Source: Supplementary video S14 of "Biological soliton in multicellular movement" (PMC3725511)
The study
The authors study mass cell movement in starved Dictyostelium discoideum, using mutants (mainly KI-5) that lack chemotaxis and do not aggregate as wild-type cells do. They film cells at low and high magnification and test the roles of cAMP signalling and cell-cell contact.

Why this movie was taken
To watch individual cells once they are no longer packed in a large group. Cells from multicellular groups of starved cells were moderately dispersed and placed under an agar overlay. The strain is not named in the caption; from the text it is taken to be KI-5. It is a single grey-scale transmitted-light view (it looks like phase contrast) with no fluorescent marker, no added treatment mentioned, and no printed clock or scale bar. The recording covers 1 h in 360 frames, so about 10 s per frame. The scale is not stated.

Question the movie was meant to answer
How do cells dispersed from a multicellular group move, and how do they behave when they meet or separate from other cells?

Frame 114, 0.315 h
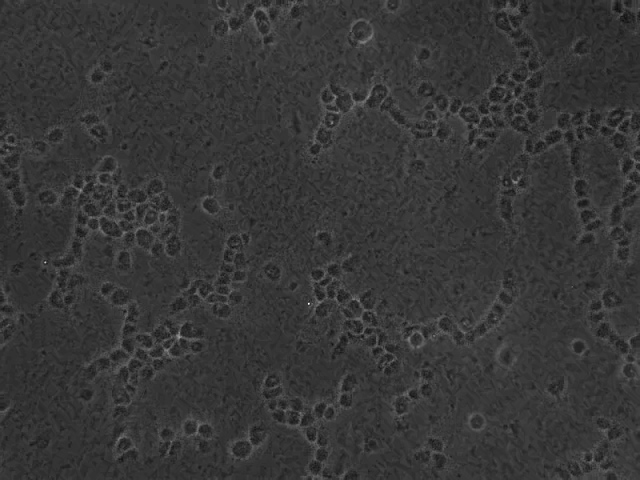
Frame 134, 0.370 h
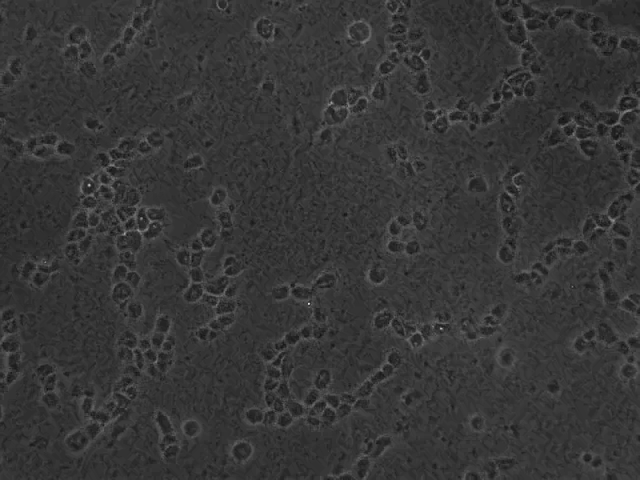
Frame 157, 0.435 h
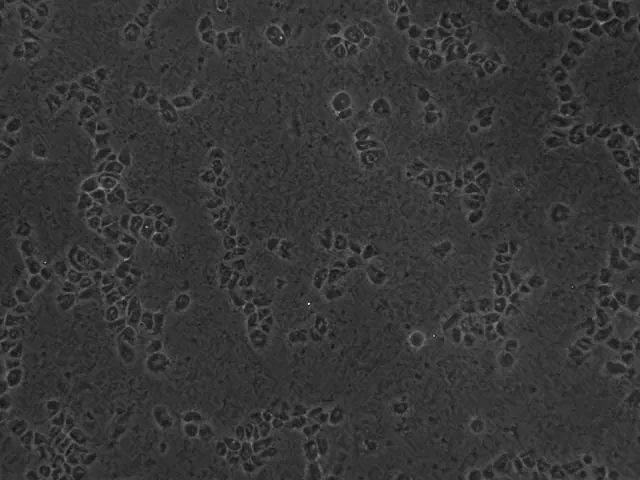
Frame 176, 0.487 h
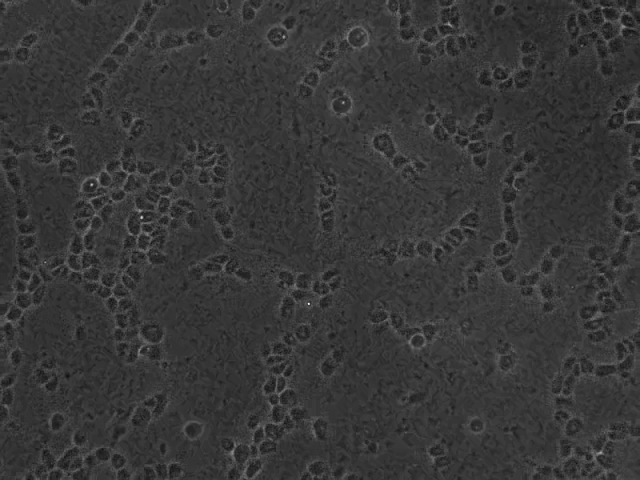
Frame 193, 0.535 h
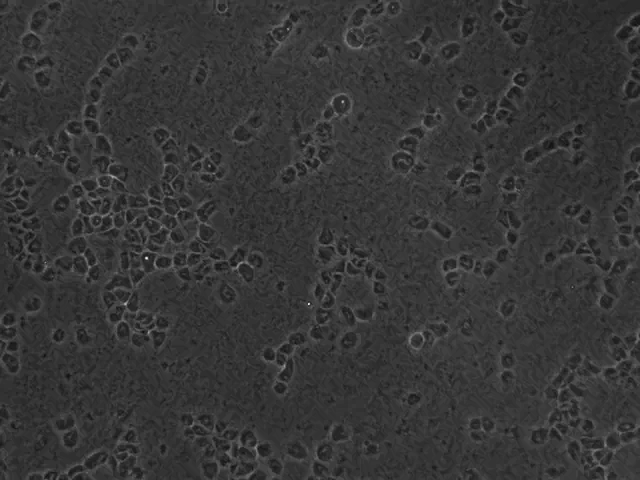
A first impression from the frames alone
Packed sheets re-form at the same site around a constellation of immobile cells while travelling cells turn over. Seen: after the first sheet breaks up, polygonal packing returns at this site near 0.31, 0.51-0.54, 0.71-0.74 and 0.97-1.0 h, with loosening between. At least four rounded cells there keep nearly constant relative positions through much of the second half, and the packed groups gather on or beside them. The notes stress that no aggregate lasts, but this place seems to persist although its membership does not. Inference: immobile adhesive cells may pin mobile groups and act as nucleation sites in cells that lack chemotactic guidance. Alternatives are chance, a locally sticky substrate, or residual local attractant.

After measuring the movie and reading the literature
Slime-mould crowds keep returning to one spot
In one film of amoebae that cannot follow chemical signals, packed crowds thinned and re-formed at one spot four times in an hour, while 13 still cells lying elsewhere had no more neighbours than chance, so single still cells do not seem to be what draws the crowd.

What is untested comes first. The movie cannot tell a trail laid down by cells from an uneven surface or agar gap, there is only one cluster of still cells, and individual cells were not tracked.

The observation stands. At one site, sheet cover peaks near frames 40, 120, 170-215, 265 and 355 and falls between: 4 troughs and 4 returns. From frame 113 it averages 0.48 against at most 0.139 in distant discs. Before that the site barely leads, and late in the movie another sheet appears elsewhere. Focus and drift do not explain it, and the timing is no reliable rhythm. It is one site, picked after viewing.

The pinning idea is not supported for single still cells. Around 13 still objects away from the site, moving cells are as common as at random places (0.223 against 0.227, then 0.276 against 0.289). They are neutral, not avoided. Arrivals give mixed results: density fell at four and rose at two. The site was packed by frames 31-50, before the set of six was complete, and in the last ten minutes density around its still cells equalled random places, although over the longer window of a check it was higher. A cluster acting together remains possible.

The stronger lead is reuse of ground. Away from the site, ground that groups had used and then left empty for 10-15 min was used again more often than never-used ground at equal distance from current paths, in 7 of 7 overlapping window sets. Path maps agree, weakly at the longest gap. This favours a place effect, but not which one. Cells at the site do not move consistently slower (2.77 against 2.84 px per frame), though 4 of 6 windows were lower.

In S8 a packed spot stays in place for about 20 min with sheet cover 0.85 against a mean of 0.08 elsewhere. It persists rather than returning, looks optically different and may contain still cells. About seven still cells outside it have cover of 0.00-0.23, none a comparable sheet.

The source paper uses this movie for end-to-end contact and chain breakage; none of its five figures or supplement shows a returning site. The nearest known work, contact following in the same mutants, explains chains and bands; return to vacated ground is what is left as new. Decisive tests: place fixed cells singly and in clusters on fresh agar, and clear a hub or wash the surface to see whether newcomers still gather there.

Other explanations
1. Single still adhesive cells pin groups. About 10%; a CLUSTER of them about 10% more. Seen against: 13 isolated still objects have moving-cell occupancy 0.223 against 0.227 at random places (frames 113-236, 8 of 13 below, p = 0.43) and 0.276 against 0.289 (frames 237-360, 9 of 13 below, p = 0.26); sheet cover 0.028 against 0.020 and 0.047 against 0.045. So they are neutral, neither attracting nor repelling. My earlier wording that they are depleted used a baseline that included the site and is withdrawn. Relative density at the site fell from about 2.2-3.3 to 1.7-2.05 of field mean while the set assembled; in frames 301-360 moving-cell density at site cells, 0.28-0.32, equals random, 0.272 +/- 0.086.
Seen for: site cells have 0.38-0.57 occupancy against 0.23-0.29 at random. After-arrival changes are mixed: of six isolated cells with a datable start, density fell at 4 (H, I, J, P) and rose at 2 (K 0.76 to 1.17, M 1.09 to 1.49); site cell B also rose. Automatic detection, specks included, put non-site objects slightly above random in 4 of 6 windows. In S8, 6 of about 7 still cells outside the spot have sheet cover 0.11-0.23, above the mean of 0.08 but within the maximum of 0.30. One cluster exists, so cluster action cannot be tested.

2. Local trap in the preparation (surface, agar gap, debris). About 20%. Explains hub and path reuse equally well. Slowing is not consistent: site speed after frame 113 is 2.77 against 2.84 +/- 0.28 in 95 overlapping discs. But it was lower than elsewhere in 4 of 6 windows, e.g. 2.54 against 3.04; flow measures texture, not tracked cells.

3. Chance remnant with slow dispersal. About 10%. For: one site, chosen afterwards. Against: cover fell to 0.09-0.28 and returned 4 times.

4. Residual attractant. Below 5%: strain reported to lack chemotaxis. Radial flow is near zero but inward in 3 of 6 windows (-0.28, -0.39, -0.38 px/frame), so not excluded.

5. Drift, focus, or counting still cells themselves: not the main cause.

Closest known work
Nearest opened: PMC7213982 (passages): same KI cells, contact following locomotion and travelling bands. Same: chain and band formation by contact. Left as new: groups returning to one fixed spot and reusing ground after it has stood empty.
PMC3725511 (source, opened): turnover in moving bands; no fixed site.
PMC13710842 (passages): KI spirals with a rotating core; aggregates scraped from it disperse. Here tangential flow is weak and changes sign, so not the same.
PMC7519010 (passages): model of self-propelled groups among tethered obstacles, giving trails, bands, clusters; no Dictyostelium test.
PMC6408547 (abstract only): centres arise in dense areas through cAMP waves; differs because KI-5 lacks chemotaxis.
Two searches for amoeba trails or path reuse gave no match, but full texts outside open PMC were not reachable.

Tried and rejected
Regular rhythm (about 13 min by eye): not above other places. Vortex: weak tangential flow of changing sign. Consistent slowing: not found over the second two-thirds, though mixed by window. Episode count: threshold-dependent. Automatic still-cell lists picked up texture and specks; a curated list was used, and its residence times are rough because dense crowds also count as occupied. Claim that isolated still cells are depleted: withdrawn after matched random places. First path correlation was too generous; stricter versions in checks. One script failed for a missing library.

